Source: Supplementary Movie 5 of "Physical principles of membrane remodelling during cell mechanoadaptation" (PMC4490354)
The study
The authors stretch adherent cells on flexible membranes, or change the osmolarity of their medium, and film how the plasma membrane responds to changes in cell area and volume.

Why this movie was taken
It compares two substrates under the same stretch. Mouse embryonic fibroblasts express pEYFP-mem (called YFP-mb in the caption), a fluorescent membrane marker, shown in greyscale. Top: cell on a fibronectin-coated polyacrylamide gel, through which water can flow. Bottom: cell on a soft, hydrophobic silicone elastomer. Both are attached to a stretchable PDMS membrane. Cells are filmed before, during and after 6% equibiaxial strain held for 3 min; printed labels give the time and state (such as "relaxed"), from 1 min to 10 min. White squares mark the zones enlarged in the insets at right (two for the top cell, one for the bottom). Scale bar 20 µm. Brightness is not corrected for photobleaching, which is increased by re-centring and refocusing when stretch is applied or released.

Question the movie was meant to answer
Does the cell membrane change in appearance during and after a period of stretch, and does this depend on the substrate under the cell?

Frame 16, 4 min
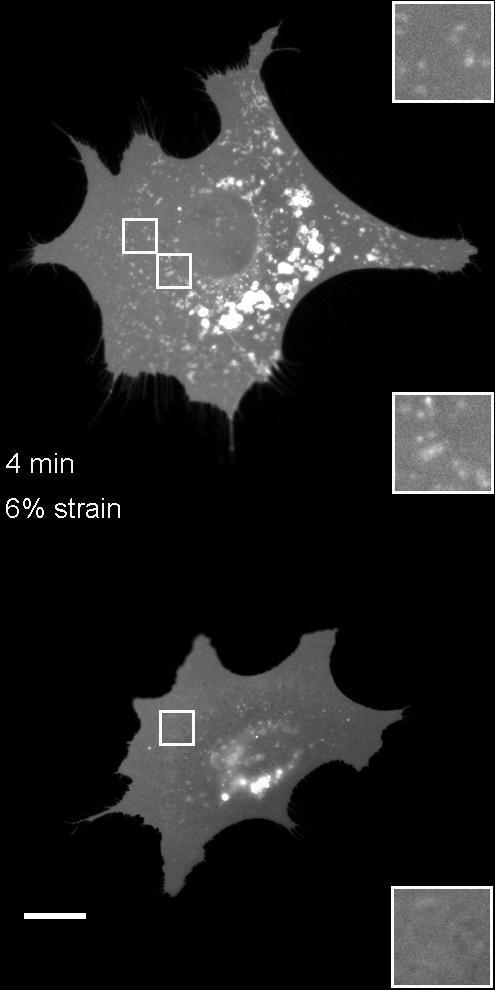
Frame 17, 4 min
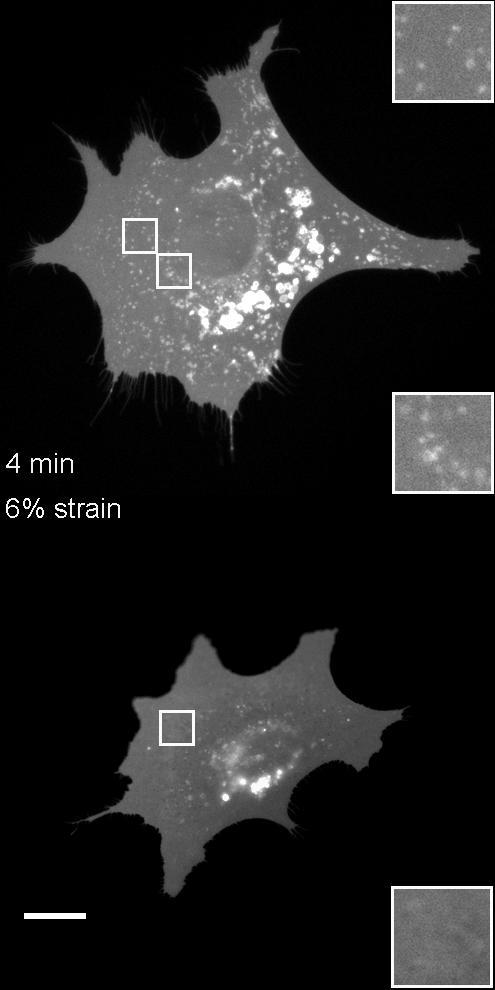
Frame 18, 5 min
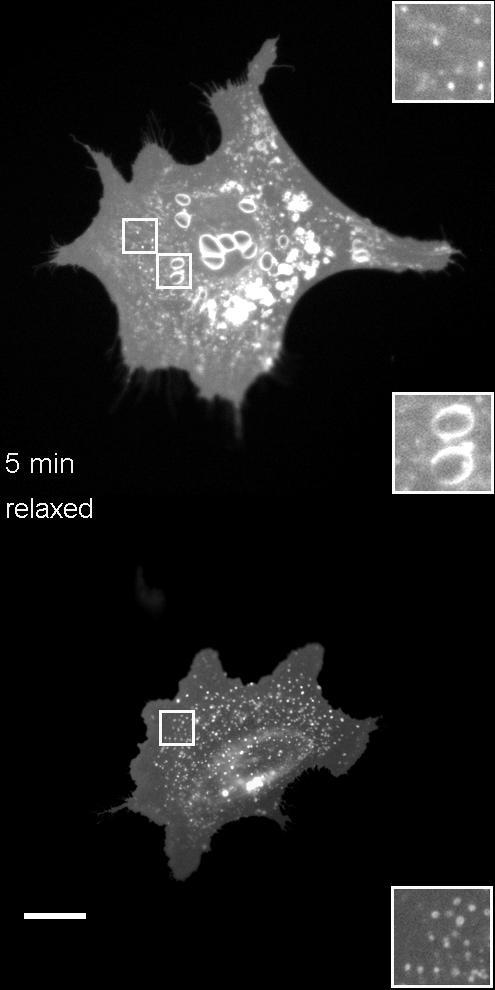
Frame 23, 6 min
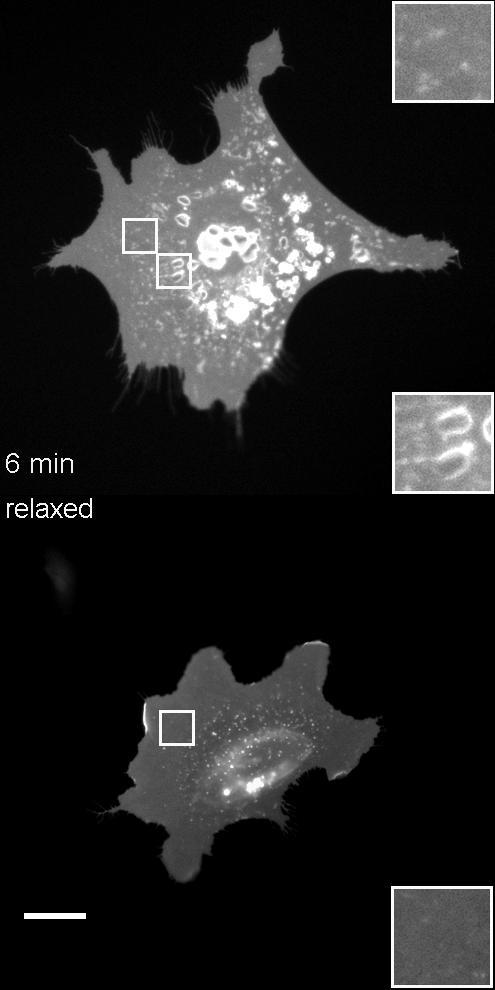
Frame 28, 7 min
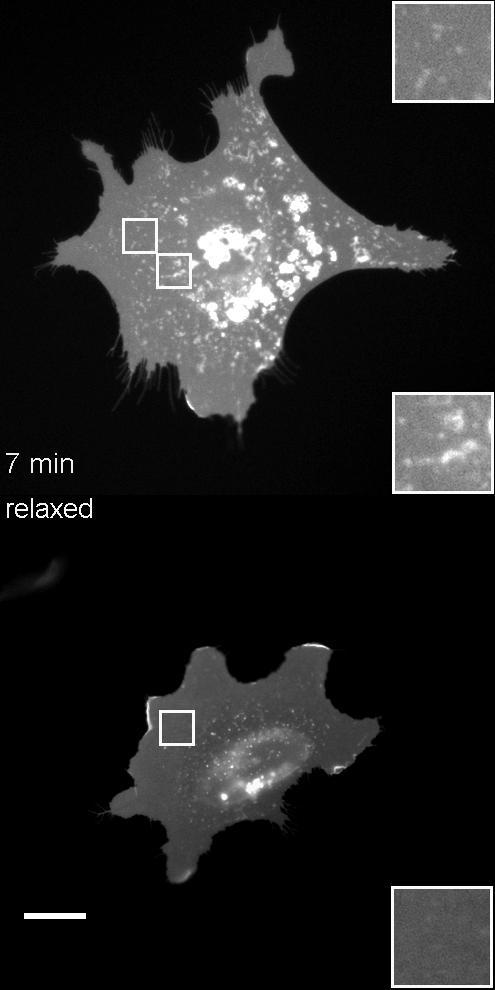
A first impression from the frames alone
The largest dilations keep growing after release while smaller neighbours begin to shrink. Seen: the nuclear cluster gains lobes and spreads for about 45 s after release, a new ring opens near the inner zone, and smaller isolated rings meanwhile narrow. Simple expulsion of water by a recoiling gel followed by uniform draining would predict that all rings shrink together. Inference: liquid may move laterally under the cell from small pockets to large ones, as in pressure-driven coarsening. Alternatively, the gel under the nucleus keeps releasing water longer, or the cortex there resists less. The notes record the uneven timing but do not treat it as exchange between pockets.

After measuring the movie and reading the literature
Water blisters under one stretched cell drain unevenly
In one cell on a gel, water blisters near the nucleus swelled more after stretch release than the isolated ones, and four of six there later drained more slowly, but the sizes do not show small blisters feeding big ones.

Not tested, and not testable in this movie: blister height and volume, water exchange between blisters, and repetition in another gel cell. Everything below is one cell and one release.

When a fibroblast on a water-filled gel is stretched for three minutes and released, the gel gives back water, which lifts the lower membrane into blisters called vacuole-like dilations. The first reader saw the cluster under the nucleus keep growing while smaller rings shrank, and suggested that small pockets feed large ones.

Uneven timing is partly real. Drift is negligible. In the first 15 s, five of five open nuclear lobes grow, in sum about 20%, while six of seven isolated rings rise slightly. After that the five original lobes gain only about 2% together; further spread is mainly a new sixth lobe. The outline peaks at frames 20-22 depending on threshold, then lumens fill with saturated membrane signal, which looks like collapse in place. At frame 24, four of six nuclear lobes keep at least 70% of peak area and none of seven isolated rings does; but the largest lobe and one other drain early. A new ring does open near the inset at frame 21.

The proposed exchange does not fit. In five of six frame steps both groups gain or lose together; they oppose each other only in frames 19-20. Among isolated rings, larger ones tend to lose more and distance to the cluster does not predict loss, neither significantly with seven rings. The ring nearest the cluster does lose most, which favours exchange weakly. Pocket number rises.

Other cells disagree. In Movie 4, on silicone after osmotic shock, at least three of sixteen rings grow while three shrink; in Movie 3, fourteen of fourteen shrink together. No other movie repeats stretch on a gel.

The source paper supplies an ordinary explanation: gels go on thinning for about five minutes, stronger stimuli prolong blister growth, and blisters collapse into bright membrane as water leaks. It shows this cell in Fig. 3b without a time course. My reading is local filling and local draining, slower in most nuclear lobes; why is inference. Refocusing at frame 21 and saturation weaken the comparison.

Ostwald-like blister collapse is described in lipid vesicles and predicted for lumens and vacuoles. What is left as new is a ring-by-ring timing in one cell, which is of low interest until dye exchange and volumes are measured.

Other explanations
1. Exchange from small pockets to large (the reader's inference), about 10%. The deciding tests, dye exchange and volumes, cannot be run. For: in 1 of 6 frame steps (19-20) isolated rings lose 453 units and nuclear lobes gain 1412; E, nearest the cluster (18 px), loses most by frame 22 (30%). Against: in 5 of 6 steps both groups change in the same direction; the main nuclear gain comes while isolated rings also gain; in isolated rings loss tends to rise with size (rho 0.67, p 0.10, n=7), opposite to coarsening but not significant; loss is not related to distance (rho -0.32, p 0.48); the largest lobe n1 loses more than mid-size ones; pocket number rises. Exchange between touching lobes is not excluded.

2. Focus, blur and saturation as the main cause of the apparent difference, about 15%. For: focus sharpens at frame 21, and n1 and n5 saturate. Against: n6 and n7 appear with clear lumens, and the 4-of-6 against 0-of-7 difference at frame 24 comes after refocusing.

3. Coalescence, about 5%. Fusion seen by eye in Movie 4; here walls between lobes persist while the cluster spreads.

Other causes, about 5%.

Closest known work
Nearest: PMC4490354 (source, opened in passages): same cell, structures, cause, delayed growth under stronger load, and collapse. Left as new: only the ring-by-ring timing in this one cell.
PMC10656516 (opened in passages): blisters in adhered lipid vesicles under osmotic shock; some collapse in an Ostwald-like way, with fusion and drainage to the edge; cites the source. The coarsening idea is already there; the system differs.
PMC8445475 (opened in passages): theory of hydraulic coarsening of lumens; also predicts collective collapse when pressure is screened, nearer to this movie.
PMC9944300 (opened in passages): inverse-bleb model predicting coarsening of giant vacuoles through competition for membrane; theory, endothelial cells.
Casares 2015, hydraulic fracture in stretched epithelia: seen only in reference lists, not opened.

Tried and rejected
My first version said that nuclear blisters mostly swell half a minute longer; withdrawn, because the five original lobes gain only about 2% after frame 19 and the rest is a new lobe. Cluster outline by threshold: peak frame and later decline depend on threshold. Ring n7: area unstable beside the drawn box. E at frame 25: tracking fails. Movies 3 and 4: later frames have too little contrast. Loss against distance and size: neither significant with seven rings. Volume is a proxy that assumes equal shape.

